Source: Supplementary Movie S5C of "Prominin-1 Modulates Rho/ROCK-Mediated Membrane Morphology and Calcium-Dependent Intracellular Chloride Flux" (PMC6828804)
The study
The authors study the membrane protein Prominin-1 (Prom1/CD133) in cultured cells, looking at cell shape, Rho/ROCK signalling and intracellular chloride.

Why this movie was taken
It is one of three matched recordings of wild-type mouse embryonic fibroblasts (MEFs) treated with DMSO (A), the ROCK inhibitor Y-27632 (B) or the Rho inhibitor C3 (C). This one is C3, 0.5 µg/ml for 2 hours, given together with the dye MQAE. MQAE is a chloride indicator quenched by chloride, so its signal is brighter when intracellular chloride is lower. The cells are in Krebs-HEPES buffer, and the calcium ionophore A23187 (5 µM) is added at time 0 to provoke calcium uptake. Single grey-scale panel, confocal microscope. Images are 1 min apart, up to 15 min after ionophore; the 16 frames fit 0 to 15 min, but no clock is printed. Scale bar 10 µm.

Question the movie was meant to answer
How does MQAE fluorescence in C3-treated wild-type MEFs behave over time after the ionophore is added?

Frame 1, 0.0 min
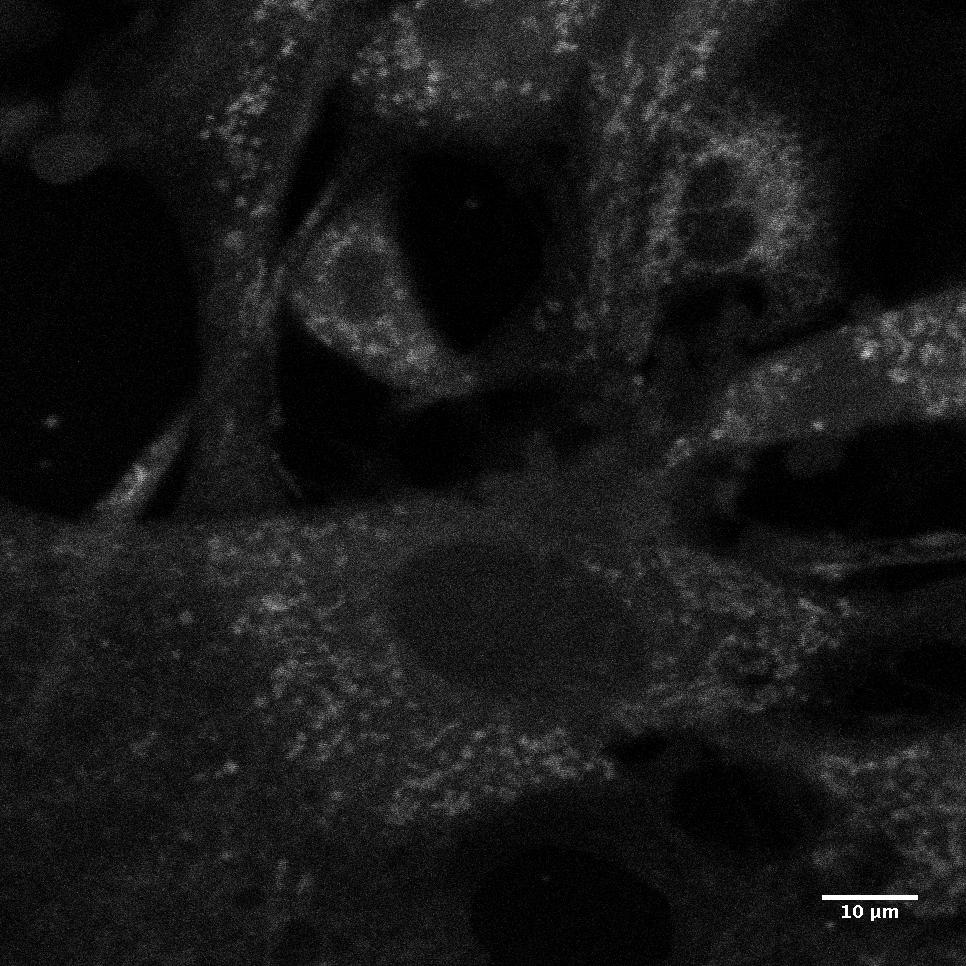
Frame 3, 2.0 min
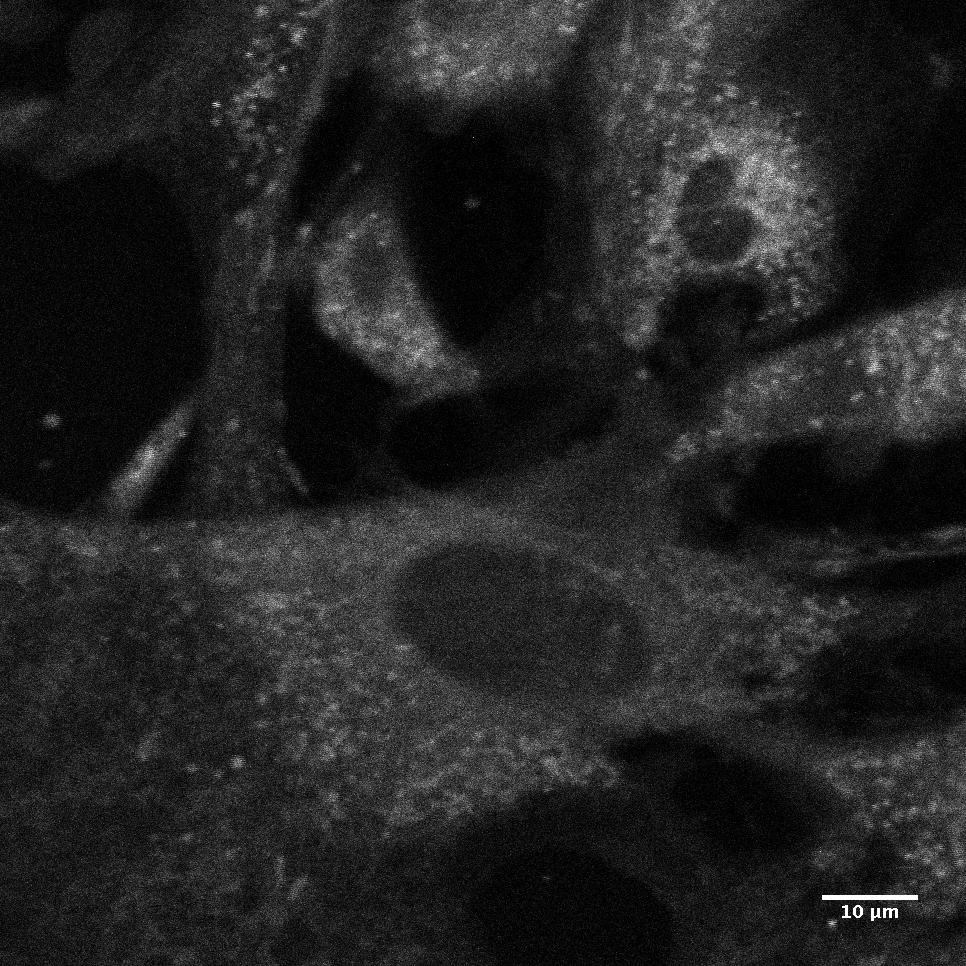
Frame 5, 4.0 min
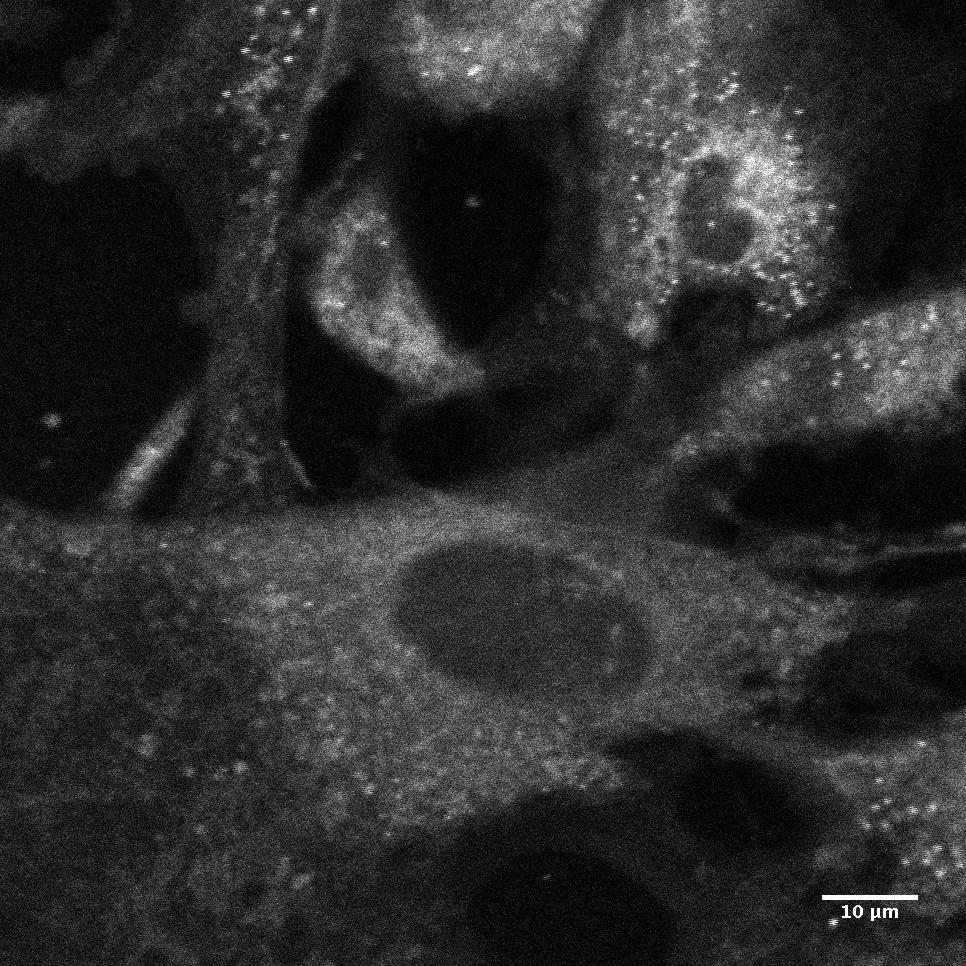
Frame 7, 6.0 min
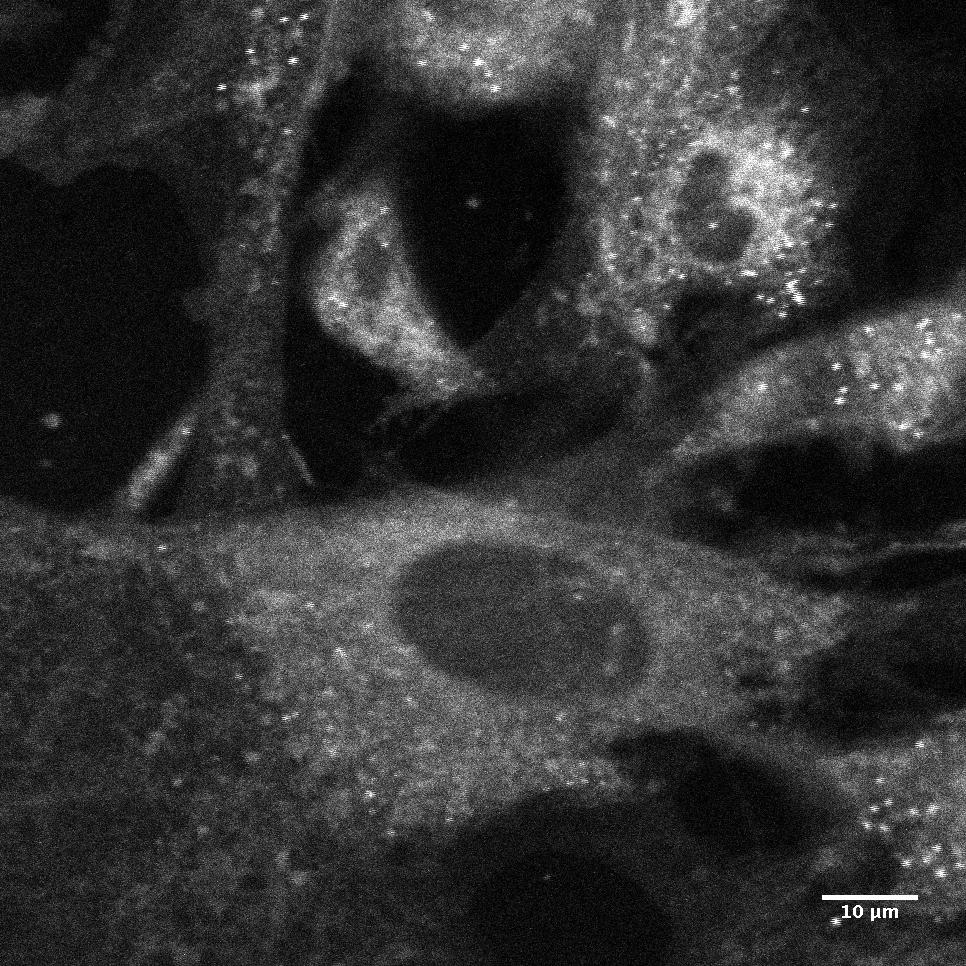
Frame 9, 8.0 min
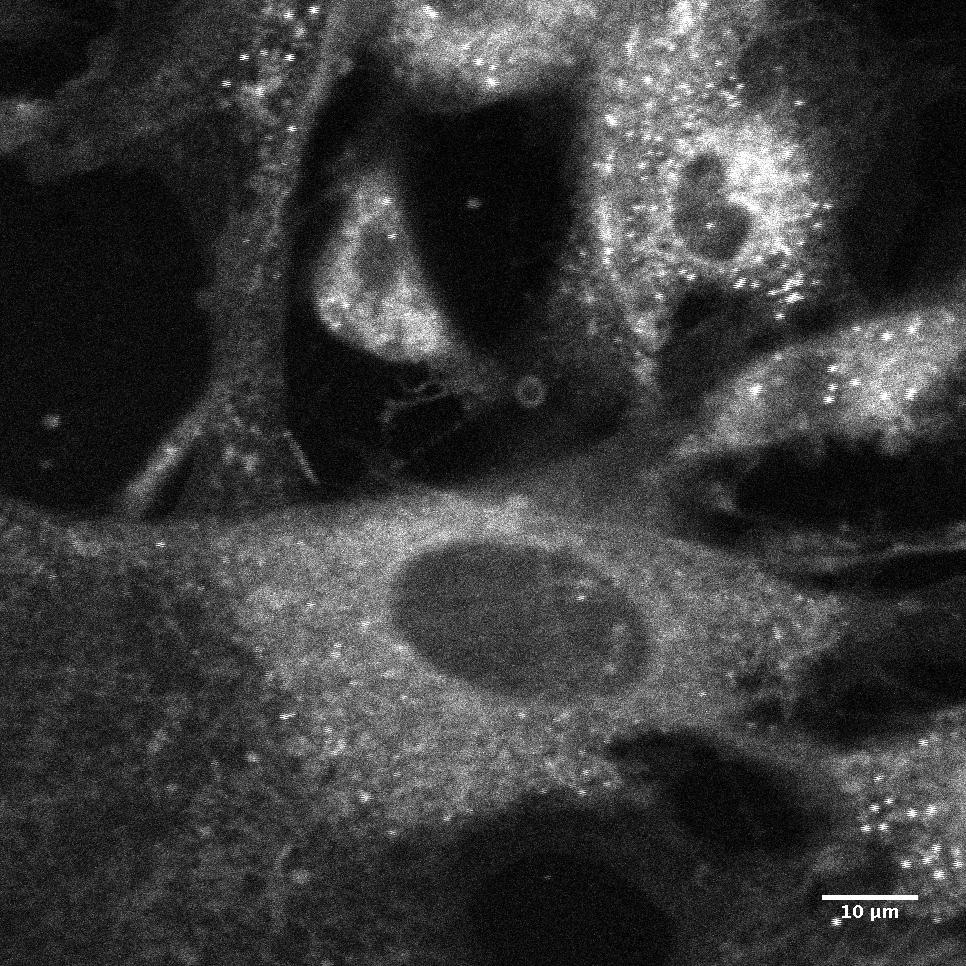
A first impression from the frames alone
The large, slow rise is strongest in organelle-rich cytoplasm and also occurs in a cell-free speck, so part of it may be fluorescence of the ionophore itself. Seen: perinuclear cytosol climbs three- to fivefold until about 13 min, the thin periphery of the same cell only about twofold with a plateau by 8-9 min, and a speck in a gap brightens about 3.5-fold. Known: A23187 is lipophilic and fluoresces under near-UV excitation, overlapping MQAE's range; its 4-bromo form is preferred with fluorescent dyes for that reason. Inference: ionophore partitioning gradually into ER, mitochondria, lipid droplets and lipid-containing debris would give a slow saturating rise in membrane-rich places, which freely exchanging cytosolic chloride would not. Against it, the matched DMSO and Y-27632 recordings do not rise as far with the same ionophore, and the contribution depends on excitation settings not given here.

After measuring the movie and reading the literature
Ionophore glow may contaminate a chloride-dye signal: unproven
After a calcium-raising drug is added, the chloride-dye signal rises about three- to sixfold in the thick part of one cell, including its nucleus, and some specks outside cells also brighten, but without dye-free cells the movies cannot show whether the drug itself is glowing.

The tests that would decide this, A23187 without dye or a non-fluorescent ionophore with dye, are not among the files. The cause is therefore untested.

The movie shows C3-treated fibroblasts loaded with a dye that brightens when chloride falls, after addition of the calcium ionophore A23187. The first reader saw a slow rise, largest near organelles and also in a cell-free speck, and suspected fluorescence of the ionophore.

The rise is real light: noise statistics show no change of detector gain. In the flat cell 3 of 3 perinuclear patches rise 3.5- to 6-fold and 3 of 3 thin patches about twofold, with a plateau near 8-9 min. The reader's speck rises 3-fold by fit at constant width; 4 of 4 bright specks rise, but the others only 1.4-2-fold at peak, and two partly fall back.

The organelle pattern does not hold here. Two of two nuclei measured rise strongly, 3.2- and 5.9-fold. The contrast is thick against thin, though out-of-focus light may fill the nuclei. Initial granules fade into a rising surround and different ones appear later; dye release and uptake of a new fluorophore both fit.

Other movies cut both ways. Specks brighten clearly in only one of five, S4A (27 of 27 detected, median 2.8-fold). In Y-27632 and wild-type S3A a focus disturbance spoils the test; in the knockout the rise is weak, and in DMSO nearly absent. In the single knockout cell granules appear from almost nothing and perinuclear signal rises 2.6-fold while the nucleus stays flat, as a lipid-seeking fluorophore might do. In the single Y-27632 movie the cells end dimmer than they began, so a large uniform ionophore signal is not general. Unknown settings prevent a numerical ceiling.

I conclude that some non-chloride light is likely in specks and background of two movies, but its source and its share of the cell signal cannot be told. I put a substantial ionophore share at about 25%.

The paper plots one intensity per cell as chloride efflux. In Methods, Fig. 5 and Supplementary Figs 6 and 7 I found no dye-free ionophore control. The example movies do not follow the plotted order, and the DMSO movie has a step between frames 6 and 7 that may be a gain change. The nearest opened paper reports a different A23187-specific dye artefact; MQAE intensity has known non-chloride influences. Searches found no report of this combination.

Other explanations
1. Ionophore fluorescence is a substantial part of the rise (about 25%). For: 4 of 4 specks here and 27 of 27 in S4A rise, S4A also with a near-constant noise slope; background rises; in the KO cell granule contrast goes from 6 to about 100, then 77, while the nucleus stays flat; granules gain contrast in Y-27632 (33 to 63) before fading to 38. Against: Y-27632 cells end dimmer than they began; DMSO specks nearly flat; two of the four bright specks here fall back while the cells keep rising; nuclei rise. Grey levels cannot be carried between movies (settings unknown). That A23187 fluoresces under near-UV is from memory; no open paper stating it was found.
2. MQAE adsorbing to, or released into, debris and medium (about 15% as main cause of the speck effect). Not separable from 1 without dye-free cells.
3. Focus or illumination change as the main cause (about 15%). For: frame-2 disturbance in Y-27632, S3A and KO and an interrupted frame 3 in S4A; background rises here. Against: main speck width constant; regional ratios differ from 1.5 to 6.
4. Detector gain or contrast change: rejected for the main movie. Suspected in the DMSO movie: noise slope 1.06 to 1.69 between frames 6 and 7 as the nucleus jumps 55.6 to 91.8; against that, its background falls at this step (7.2 to 5.9), and sharper texture or focus could contribute.

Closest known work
Nearest opened: PMC5487341: A23187 but not ionomycin alters a dye readout (calcein/cobalt) by direct A23187-cobalt interaction. Same: an A23187-specific artefact in a dye assay, with another ionophore as discriminating control. Different: signal loss through metal binding, no MQAE, no intrinsic fluorescence. Left as new: only the possibility of such contamination in this MQAE experiment, unproven.
PMC6828804 (source, opened): same experiment, rise read as chloride efflux.
PMC4148895 (opened): review; MQAE self-quenching, interaction with other anions, poor retention and bleaching; single-band signals cannot separate probe concentration and path length. Same: non-chloride causes of intensity change. Different: nothing on A23187 in the passages returned.
PMC8481871 (opened): MQAE lifetime imaging with filtering against autofluorescence.
PMC4678706 (opened): MQAE calibration in vomeronasal neurons with other ionophores; no passage on A23187 returned.
PMC4444355 (abstract opening only, not opened): A23187, zinc and Fluo-3.
Eight searches; none returned a paper on A23187 fluorescence in an MQAE assay.

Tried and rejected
Detector gain or display scaling in the main movie: rejected, noise slope constant within about 8%. Main speck coming into focus: width constant. Lateral drift: 4 px or less. Organelle-specific rise as stated: not upheld in this movie, since 2 of 2 nuclei rise, although the KO cell does show it. S4A as a GFP negative control: impossible, it is an MQAE recording. Y-27632 or KO grey levels as a numerical ceiling for ionophore light in C3: rejected, settings unknown. Y-27632 and S3A specks as clean repeats: withdrawn, focus disturbed at frame 2 and fits disagree with apertures. S4A specks absent at frame 1 (23, many with one sharp step) were not counted, as particles may have landed. Large bright drifting particles appear after the ionophore in Y-27632 and WT; nature unknown.

